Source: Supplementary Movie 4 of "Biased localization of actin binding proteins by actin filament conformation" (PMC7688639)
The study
The authors make mutants of the actin-binding domain of utrophin (tandem calponin homology domains, CH1–CH2), compare where they sit in living cells with the unmutated domain, and measure the binding of single molecules to actin filaments in vitro.

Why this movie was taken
It is part of the live-cell comparison of mutants in migrating cells. The cell is a PLB cell, from a line differentiated with DMSO into neutrophil-like cells, on fibronectin-coated glass. It expresses two probes at once: utrnWT, the unmutated domain (green, GFP fusion), and utrnΔN (magenta, mCherry fusion), which lacks the N-terminal flanking region and carries Q33A T36A at the CH1–CH2 interface. Both probes bind actin filaments; where the two colours overlap at similar strength the image looks whitish. One merged panel, live confocal imaging with a 60x objective. 60 frames; the printed clock runs from 0 to 590 s, about 10 s per frame. No scale bar is visible in the two frames seen.

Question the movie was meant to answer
How are the two probes distributed in a moving cell, relative to each other, and does this change over time?

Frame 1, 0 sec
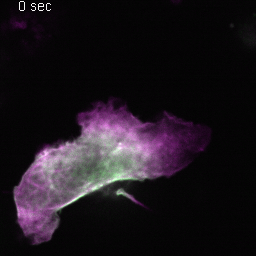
A neutrophil-like cell crawls by polymerizing branched actin under the membrane of its leading lamellipodia, while at the rear and sides myosin II contracts an actin cortex that is typically more stable. Both probes report filaments, so the experiment asks whether two versions of one actin-binding domain read the same network differently. The Q33A T36A changes probably loosen the CH1–CH2 interface, and losing the N-terminal flank should alter affinity; binding speed or a preference for certain filament structures could then sort the probes.

The cell is already spread and polarized, and the probes are already separated. utrnΔN dominates the thin, ruffled protrusions along the convex side and at both ends, most strongly in the broad lobe on the right, where utrnWT is scarce. utrnWT is relatively enriched in the cell body and along the smooth concave edge, where both probes mark a taut actin cable, probably contractile. That shape suggests the concave edge is the rear, though one frame cannot show movement. A thin strand lying just behind it, probably a retraction fibre, is mixed near the cell and utrnΔN-rich at its far tip. Only the relative gradient is informative, since expression and display scaling set the absolute balance.

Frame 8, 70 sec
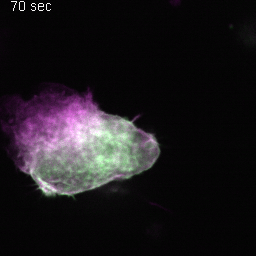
The cell resolves several competing protrusions into one front. By 10 s it opens a new lamellipodium on the convex side, which expands into a broad lobe while the right lobe, the neighbouring ruffle and the lower-left end withdraw, mostly by 40 s. In other neutrophil-like cells, membrane tension and limited polarity signals let one front suppress its rivals, probably the case here. The concave edge bulges outward as the ends pull in, and retraction fibres remain at the lower-left corner, supporting the earlier reading of that side as rear.

Probe balance follows these changes. utrnΔN dominates the new lobe from its first appearance, whereas the withdrawn right end becomes mixed, edged by cortex carrying both probes, and utrnWT brightens in the body behind the front. The separation therefore remodels within tens of seconds. utrnΔN may occupy fresh filaments sooner, or prefer their structure, while utrnWT stays with older actin; the movie cannot yet separate these. The lobe is too broad and persistent to be a lag between channels.

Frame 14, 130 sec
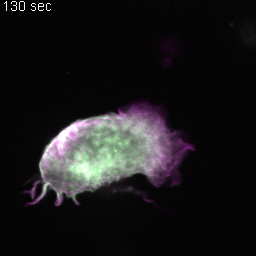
The cell reverses polarity. The former front begins withdrawing by 80 s, before a small ruffle appears at the opposite, cortex-edged end at about 90 s. That ruffle becomes a lamellipodium by 100 s and keeps widening, while the old lobe collapses into folds and then a smooth, rounded edge. The earlier front was therefore only a temporary winner. Loss of its Rac-driven assembly probably freed the other end to protrude, with myosin contracting the new rear.

utrnΔN again leads in the new lamellipodium, in a place where both probes were mixed at 70 s, so its enrichment follows protrusion rather than a fixed region. In the collapsing lobe, utrnΔN still dominates the folds at 100–110 s; by 130 s both probes mark the compacted cortex, both brighter than before but utrnWT having gained more. This lag fits gradual filament replacement or remodelling. Yet the retraction fibres, lengthening at the lower-left corner, are utrnΔN-rich at their tips. Filament youth alone can explain that only if actin is being renewed at those tips, which the movie cannot show.

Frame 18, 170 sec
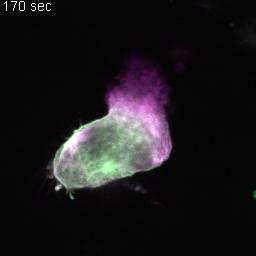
The front narrows and turns the cell. Two sectors of the new lamellipodium coexist until about 150 s; then the upper one keeps extending while the right-hand one withdraws, becoming a smooth, cortex-edged corner by 160–170 s. Rac-driven assembly has probably concentrated in the winner. The opposite end advances as most of its retraction fibres shorten to knobs, consistent with detachment and myosin-driven rear contraction.

The surviving lamellipodium now shows a clear gradient: utrnΔN nearly alone at its dim tip, then brighter, then mixed with utrnWT at the base. If older actin lies farther back, as retrograde flow produces in other lamellipodia, utrnWT may accumulate as filaments age; a change in filament architecture or conformation would look similar. Along the non-protruding upper flank the order reverses, with a thin utrnWT-rich rim outside a utrnΔN-rich patch. utrnΔN therefore does not simply favour any cell edge. The retracted corner remains utrnΔN-rich inside its mixed rim, another sign of lagging turnover.

Deep in the body, a bright two-probe actin patch turns utrnWT-rich by 160–170 s because utrnΔN declines first, the same order of events without any protrusion.

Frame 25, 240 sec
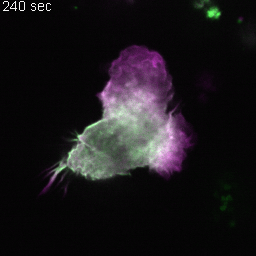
The cell splits its front again. The upper lamellipodium extends until about 210 s and broadens, then stalls, rounds up with a ruffled rim and draws back from about 230 s. Meanwhile the right corner, smooth-edged through 210 s, puts out a thin utrnΔN-rich rim by 220 s that grows into a second lamellipodium. The upper sector's win at 170 s was therefore temporary. The rival appears as that front stalls and before it retreats, so slowing may have released membrane tension or Rac activity for it. The rear narrows and trails new retraction fibres that carry both probes at their bases and are increasingly utrnΔN-rich toward their tips, consistent with contraction against remaining adhesions.

The right corner shows the sequence clearly: its utrnΔN-rich interior becomes strongly mixed by 220 s, while fresh protrusion outside it is again nearly pure utrnΔN. The mixed zone also spreads forward into the upper lamellipodium's base, and the flank's utrnΔN-rich patch, probably a remnant of the collapsed lobe, fades. These conversions over tens of seconds support ageing or remodelling of actin, without distinguishing them.

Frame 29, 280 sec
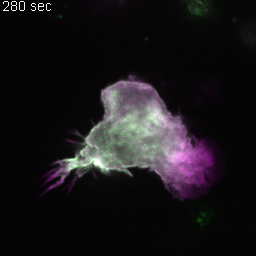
The cell shifts its protrusion to the right front. The upper lobe keeps withdrawing, its ruffled rim giving way by 270 s to a smooth, taut edge with only a small utrnΔN-rich ruffle left outside. Protrusion meanwhile concentrates in the lower part of the right lamellipodium, which becomes a broad utrnΔN-dominated front by 270–280 s. Rac-driven assembly has probably shifted there, leaving contractile cortex to shape the losing lobe.

The upper lobe's utrnΔN-rich interior becomes dim and mixed within about 30 s, inside a rim carrying both probes. On ground the lobe still covers, utrnΔN has fallen since the lobe stalled while utrnWT has not risen. Conversion in a retreating lobe therefore involves losing utrnΔN, probably as protrusive actin disassembles, rather than only utrnWT arriving. The quiet shoulder of the right front also becomes mixed.

At the rear, the body compacts into a bright two-probe knot, probably through myosin contraction, while retraction fibres lengthen from nearly stationary tips. Those tips have stayed utrnΔN-rich for over a minute, longer than it takes the lamellipodium's base to become mixed. They must differ in structure, or be renewing their actin locally.

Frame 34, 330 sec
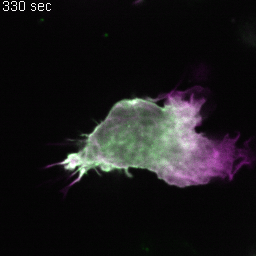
The cell polarizes into a clear front and rear, but its front forks. The main front advances steadily to the border of the field, and by 320–330 s its margin breaks into spiky projections while its lower flank smooths into a mixed edge. The quiet shoulder restarts by 290 s and becomes a second branch. It sends out a thin utrnΔN-only veil at 300–310 s, which folds along its edge by 320 s and is partly drawn back by 330 s, probably a ruffle that failed to adhere.

Behind both branches the mixed zone moves forward: the shoulder's base turns from utrnΔN-rich to mixed within about 40 s, although its edge is still ruffling. Both probes brighten there, utrnWT more. Conversion therefore does not require collapse of the protrusion, which favours ageing or remodelling behind the edge.

The old upper lobe sinks into the body, and its rim becomes utrnWT-rich as cortex takes over. At the rear, the fibre bases gather into a bright two-probe knot by 320 s, consistent with myosin contraction, while the remaining tips stay utrnΔN-rich.

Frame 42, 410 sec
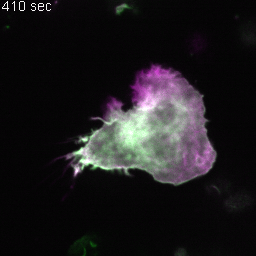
The cell switches fronts again: the right front that led at 330 s loses to the shoulder branch. The shoulder extends from 340 s until about 390 s, while the right front curls its ruffled margin inward by 370 s and is a smooth-edged, rounded lobe by 400 s. The notch between them fills as the winner broadens and turns back over the body. A small second protrusion sprouts from the previously cortex-lined flank at 400–410 s, so Rac-driven assembly is probably not confined to the winner.

utrnΔN leads at both new edges, while the winner's outer margin, no longer advancing by 410 s, becomes mixed with a thin two-probe rim. The losing lobe again keeps utrnΔN-rich folds inside its rim.

A bright actin patch also forms in the body, as two-probe spots at 380 s that merge by 400 s and look utrnWT-rich by 410 s, when utrnΔN has already begun to fall. utrnWT is at the display ceiling from 390 s, so its true share may be larger. The patch shows no utrnΔN-dominated phase, so it may be contracting or gathered older actin; new assembly there would argue against age alone. The patch near 160 s faded in the same order.

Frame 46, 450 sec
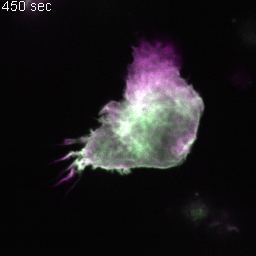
The cell concentrates protrusion in the shoulder branch and pulls in its flanks. The branch extends into a narrower tongue, while the losing right lobe rounds up and its underside straightens into a two-probe cable, consistent with contractile cortex taking over. The small second protrusion loses its utrnΔN dominance by 430 s and folds back, so assembly there was brief. The rear barely advances, probably still held by its fibres, whose tips remain utrnΔN-rich.

The tongue again shows the full gradient seen in the upper lamellipodium near 200 s: nearly pure utrnΔN at the tip, a mixed base, then utrnWT-rich body. A two-probe patch at the base peaks at 430–440 s; by 450 s utrnΔN has begun to fall there while utrnWT remains high. This suggests transient accumulation or contraction of actin that outlasts utrnΔN's share; its source is unclear. In the losing lobe, utrnΔN-rich folds compact against the rim and become more mixed, again lagging behind retraction.

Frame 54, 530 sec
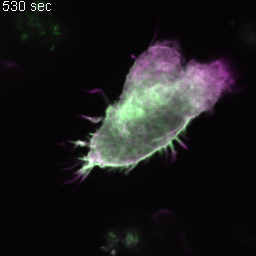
The cell moves its front once more. The tongue narrows and extends until about 490 s. A utrnΔN-rich rim appears by 480 s at the cortex-lined right shoulder and widens into a broad lamellipodium by 520 s. This starts before the tongue withdraws, so the rival may have drawn Rac-driven assembly or membrane tension away from it. By 530 s the tongue is mixed and edged by a two-probe cortex, while the new lobe's base is already mixed, though it is still advancing.

The old lobe's utrnΔN-rich folds compact into a bright two-probe knot on the flank cable by 480–490 s, which thins to utrnWT-rich streaks by 520 s: slow conversion, probably under contraction. As that flank pulls in, it leaves retraction fibres on ground the cell has just vacated. They repeat the order seen in the rear fibres, mixed or utrnWT-rich at the base and utrnΔN-rich at the tip, so the gradient is not peculiar to the old rear and may reflect bundle structure or tension. The thin strands left where the small protrusion folded back on the other flank are utrnΔN-rich almost to their base, so the gradient is not identical in every fibre.

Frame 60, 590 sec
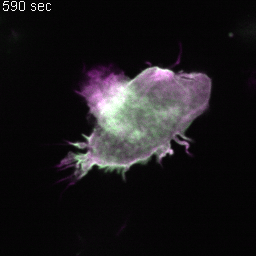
The cell abandons both existing fronts and repolarizes toward its left flank. The tongue shortens throughout, and a utrnΔN-rich fringe appears at 550 s on that cortex-lined flank, where retraction fibres had trailed, then widens into a lamellipodium through 590 s. The right lobe still has a ruffled edge at first, but smooths from about 560 s into a rounded lobe with a two-probe rim. Rac-driven assembly has probably moved again, with cortical contraction reshaping the losers.

utrnΔN leads once more, nearly alone at the new edge. A bright two-probe band builds immediately behind it, partly where utrnWT-rich actin already lay, so older actin may contribute alongside newly assembled filaments. The tongue's utrnΔN-rich folds instead compact into a bright patch beneath its rim, again converting slowly.

Right-flank fibres, straight at 570 s, curl by 590 s, suggesting detachment and lost tension. Across the movie, utrnΔN enrichment follows each new protrusion, while utrnWT dominates relatively in the body and older cortex; ageing, architecture and binding kinetics remain unresolved as causes.

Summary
The cell crawls by assembling actin at a protruding front, while a cortex, probably contracted by myosin II, shapes its sides and rear. It never keeps one front for long. A lobe opened at 10 s and led until about 80 s, when it withdrew as the opposite end took over. That front narrowed to one sector by 170 s, stalled near 210 s and lost to a neighbouring front by 280 s. A shoulder branch overtook that front by 370 s and extended to 490 s. Another lobe rose from 480 s, and a protrusion on the formerly cortex-lined flank from 550 s. Rac-driven assembly probably moved each time. Membrane tension, a long-range inhibitor of actin assembly in neutrophils (PMC4900667), may have helped rivals suppress one another.

The probes followed this cycle. utrnΔN dominated each new lamellipodium, both probes shared the zone behind it, and utrnWT was relatively enriched in the body. Losing lobes became mixed, with two-probe rims. Retraction fibres lengthened, shortened or curled as the rear and flanks pulled in.

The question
The movie answers the distribution question clearly for this cell: the probes overlap but are separated along the front-to-rear axis. utrnΔN leads at protrusive edges and fibre tips; utrnWT is relatively enriched in the body and parts of the cortex (170, 280, 450 and 590 s). The pattern is maintained but remodels with each new front. On ground a protrusion has just covered, the displayed utrnΔN:utrnWT ratio falls from about 3.4 to 2 in 30 s and 1.4 in 80 s, against about 1.1 for the whole cell. Both signals rise there, utrnWT about eightfold and utrnΔN about 3.5-fold, so utrnWT arrives late. In the retreating upper lobe utrnΔN fell instead (220–260 s).

The cause is only partly addressed. Filament age, architecture, conformation, tension and binding kinetics remain possible; CH1 binding is reported to be sensitive to filament twist, which tension can change (PMC11058685). In the same series, a HeLa cell with these two probes also has utrnΔN-rich tips on its thin spikes. In another HeLa cell, the BPAG1 domain shown in the partner channel is enriched on internal stress fibres while utrnWT marks the edge, which argues against a simple channel artefact. One cell, with no fluorophore swap or volume marker, still cannot exclude contributions from the tags or establish absolute binding.

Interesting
1. Most retraction fibres keep utrnΔN-rich tips and mixed, sometimes utrnWT-rich, bases, at the rear and on the right flank (280, 450, 590 s). At the rear, the displayed ratio is often 1–1.5 at the base and 4 or more at the tip. Tips may differ in bundling, tension, bound proteins, local actin renewal or probe exchange. The pattern is firm, the cause uncertain. Test with swapped tags, photobleaching along fibres and myosin inhibition.

2. Folds trapped in losing lobes stay utrnΔN-rich after protrusion stops, sometimes for tens of seconds (170, 450, 590 s). Filament turnover or remodelling may be slow there, or membrane folding may concentrate one signal. Moderately confident. Test with a membrane marker, photoactivatable actin and Arp2/3 or cofilin perturbation.

3. New fronts arise on cortex-lined edges, sometimes before the old front withdraws (220 and 480 s) and even where retraction fibres had trailed (550 s). Cortex may therefore be readily reversible, with rivals drawing assembly away. The sequence is clear; the mechanism is a guess. Test with Rac and myosin reporters, tension measurements and local optogenetic Rac activation.

